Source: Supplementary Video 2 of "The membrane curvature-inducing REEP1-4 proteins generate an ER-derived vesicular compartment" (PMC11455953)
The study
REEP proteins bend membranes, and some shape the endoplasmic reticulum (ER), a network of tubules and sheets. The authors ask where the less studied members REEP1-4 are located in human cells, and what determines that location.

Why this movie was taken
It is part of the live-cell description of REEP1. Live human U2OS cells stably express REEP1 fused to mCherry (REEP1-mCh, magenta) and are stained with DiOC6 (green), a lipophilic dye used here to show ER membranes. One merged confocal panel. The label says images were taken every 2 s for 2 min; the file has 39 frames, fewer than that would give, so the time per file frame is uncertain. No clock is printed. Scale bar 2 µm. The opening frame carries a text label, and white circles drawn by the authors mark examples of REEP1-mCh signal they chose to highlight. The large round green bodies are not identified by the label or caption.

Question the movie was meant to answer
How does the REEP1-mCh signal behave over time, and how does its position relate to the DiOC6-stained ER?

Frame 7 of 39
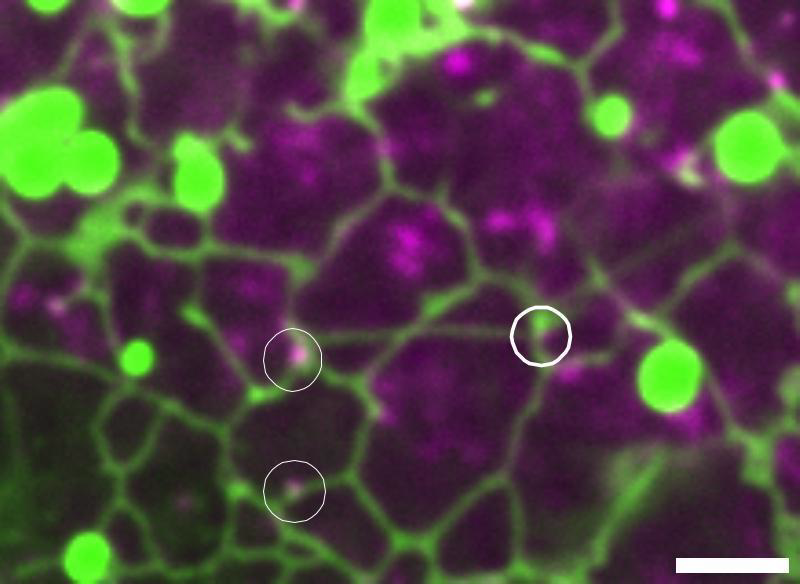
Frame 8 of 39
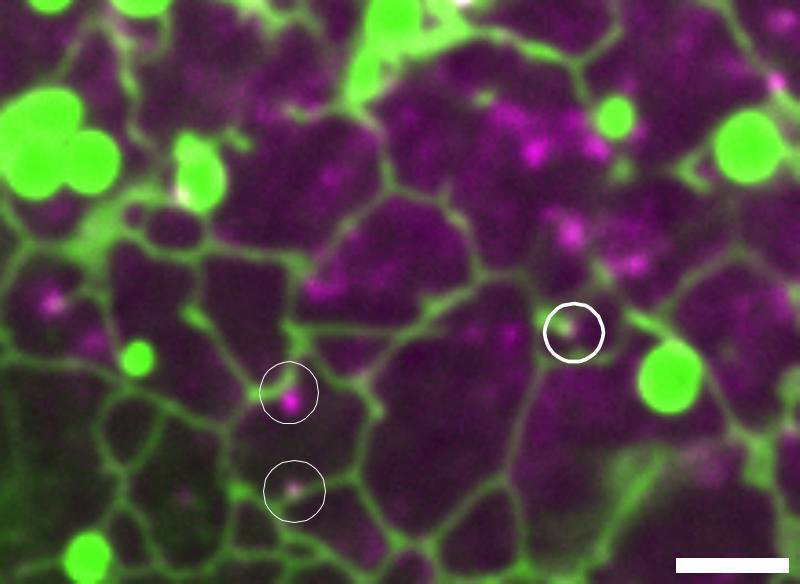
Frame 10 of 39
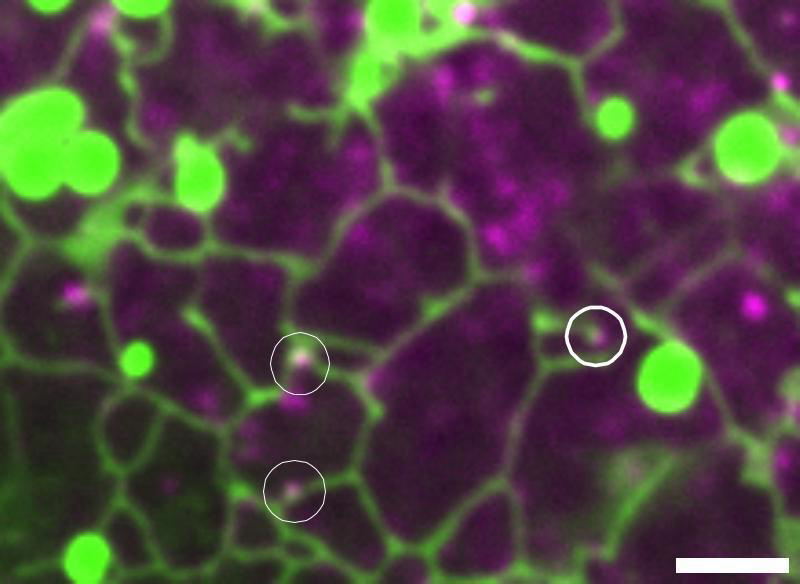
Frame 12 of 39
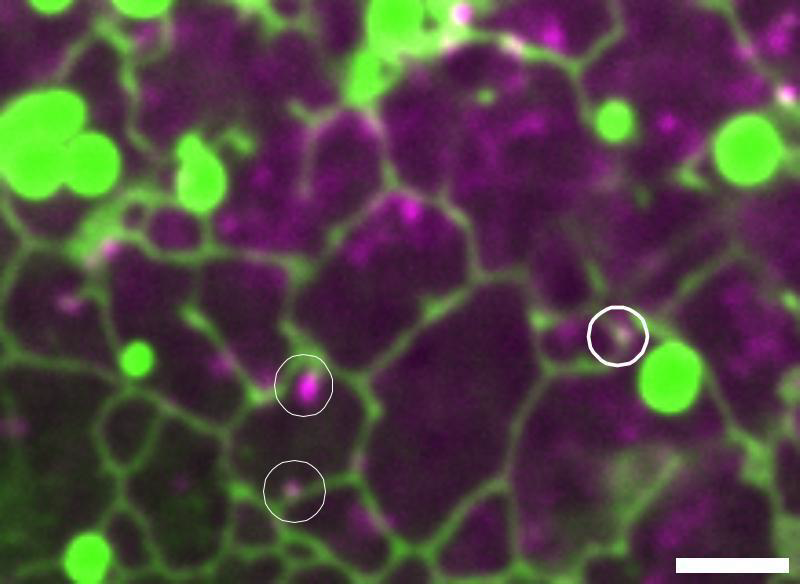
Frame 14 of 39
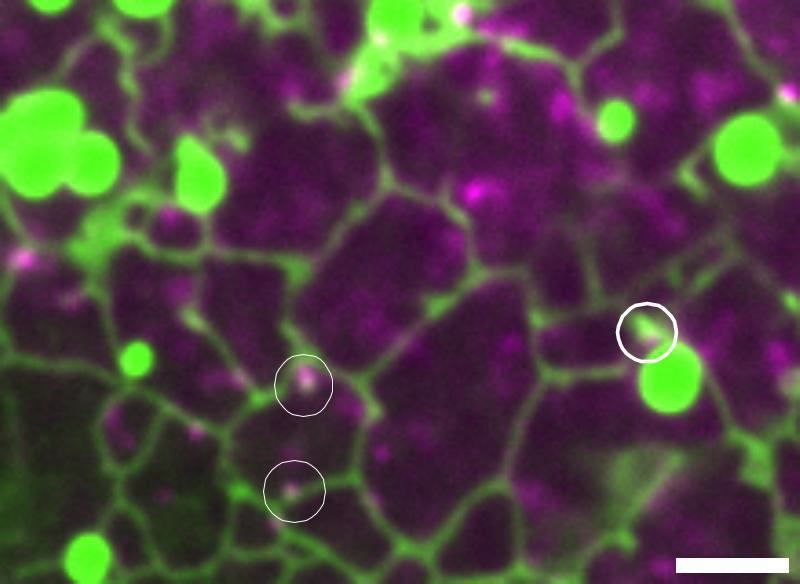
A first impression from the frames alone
A REEP1-bearing ER tip may separate from the ER and continue as an independent carrier. The frames show a straight tubule with REEP1 at its tip up to frame 7. Its strand is lost at frame 8, but REEP1 and a small DiOC6-positive spot continue together to the round body by frame 14, while the second connecting strand fades to background. The label says only that some puncta associate with ER. Here a punctum keeps a small piece of membrane after losing visible continuity. Inference: this could be scission of a REEP1-marked ER tip, giving an ER-derived vesicle, and so a possible origin for the free puncta. The alternatives are a tether thinner than detection, or a pre-existing vesicle that itself stains with DiOC6.

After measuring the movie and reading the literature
Moving REEP1 spot seems to switch ER tubules
A moving REEP1 spot at the tip of a growing ER tubule does not clearly break away as a free vesicle: in all three crossings examined (two spots, two movies) it trails a strand from the ER tubule it has just crossed, and in one of the three its older strand is lost.

First, what is missing. No REEP1-free tip crossing was scored, so REEP1 may be only a passenger; DiOC6 cannot tell fusion from tethering; and the three crossings below were circled by the authors, not a census.

The first reader saw a REEP1 punctum lead a straight ER tubule, lose it, and go on with a bit of membrane, and suggested scission into a free carrier. The first half is right. The strand, about 70 grey levels in frame 7, is at background in frame 8, leaving a stub that shortens. REEP1 and a DiOC6 spot then travel to the round body, probably a mitochondrion, by frame 14.

The second half does not hold. At normal contrast the spot looks isolated in frame 10, and the authors' circle hides the gap. With the circle inpainted, a strand joins it to the node just crossed. Its weakest point falls from 171 to 49 over frames 8-13, against 22-32 in the interior in frames 10-13. Against this, the direct corridor is only 46 and 36 in frames 12-13, and part of the path runs by an older diffuse band, so a late break is possible.

The green is not bleed-through: 353 isolated REEP1 peaks have a median excess of 2.7 and a maximum of 20.5. That control excludes puncta near ER, and in frame 10 the green at the exact REEP1 peak is only 20 above its ring.

Other crossings suggest a different reading. After crossing a diagonal tubule, the same punctum trails two strands in frames 5-6, one straight and one curved; the curved one is gone by frame 7. In Video 3 a tip crosses a horizontal tubule and a strand then rises from that tubule to the punctum while the old strand survives. So a strand from the crossed tubule is seen in 3 of 3 crossings examined, by two puncta; the old strand is lost in 1 of 3. In Video 4, the authors' release example, REEP1 leaves without visible DiOC6.

I favour a relay over a release, at about 60%. The strands are seen; fusion, pulling force and a role for REEP1 are untested. REEP1 is weak in frame 7, so a swap of puncta at the node also remains possible.

The paper reports tip association (Videos 2-3) and release (Video 4) and proposes budding and fusion; what I read does not describe crossings. The nearest other paper opened shows ER branch fission and retraction with reticulon. A decisive test is fast imaging with an ER lumen marker, bleaching the crossed node, beside REEP1-free tips.

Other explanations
1. Scission at frames 7-8 giving a DiOC6-bearing vesicle (about 10%). For: abrupt loss of the straight strand; spot looks round and separate in frame 10 at normal contrast; direct link only 36 in frame 13 against interior 22. Against: spot stays joined to the node in frames 8-13; Video 3 shows a crossing with the old strand intact. A later break, at frames 12-13, is not excluded.
2. Ordinary ER tip behaviour in which REEP1 is a passenger (about 40% as a sub-case of the relay). For: tip-led growth and junction making are general. Untested: no REEP1-free tips scored.
3. Tether without fusion (a sub-case of the relay, not separable with DiOC6). For: REEP1 and green peaks up to 10 px apart in frame 10; crossed tubule bent in Video 3.
4. Spot swap at the node (about 10%). For: weak REEP1 in frame 7 and a bright punctum at (570,370). It would affect crossing 2 only.
5. Strand is older ER shifted or lying nearby, not drawn out by the spot (about 15%). For: diffuse band in frames 5-6. Against: frames 5-6 and Video 3 show strands ending at the spot.
6. Pre-existing vesicle that stains with DiOC6 (about 5%). Against: 353 isolated REEP1 peaks nearly without green. The control excludes puncta near ER.
7. Focus, bleaching, codec or repeated frames. Against: no repeated frame, neighbouring tubules stable, loss local with a retracting stub.

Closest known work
PMC11455953 (source, passages opened): same tip-riding punctum and proposed budding and fusion; does not describe a change of parent tubule in the passages read. PMC6876568 (passages opened), the nearest other paper: fission of single elongating ER branches and retraction of disconnected branches, like the strand loss in frames 7-12; differs in using overexpressed Rtnl1 and having no marked tip that goes on to another tubule. What is left as new: only the trailing of a new strand from each crossed tubule by a REEP1 spot, in 3 crossings. PMC7090928 (not opened, abstract opening only): ER tubules extended by motors or microtubule tips; no REEP1 or relay in the text shown. PMC12312388 (not opened, abstract opening only): atlastin fusion making three-way junctions. Older work on tip-led ER growth, Rab10 leading tips and organelle hitchhiking is recalled from memory, was not found by my searches, and is a lead only.

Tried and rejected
Bleed-through as the source of the green spot (rejected, a check, with the limits given). Duplicate or spliced frames (none). The isolated look in frame 10 as true isolation (not supported after contrast stretch and inpainting). Video 4 as a second DiOC6-bearing free carrier: REEP1 leaves, the green loop stays. Seven searches found no REEP1 tip changing parent tubule; this is weak evidence, since only titles and abstracts of open papers are searched. Not run, because the call budget was nearly spent: REEP1-free tip crossings as a comparison; a census of all crossings; Video 1 frame by frame with Sec61; a positive control for the green-excess test. Not possible with these files: membrane continuity or fusion.

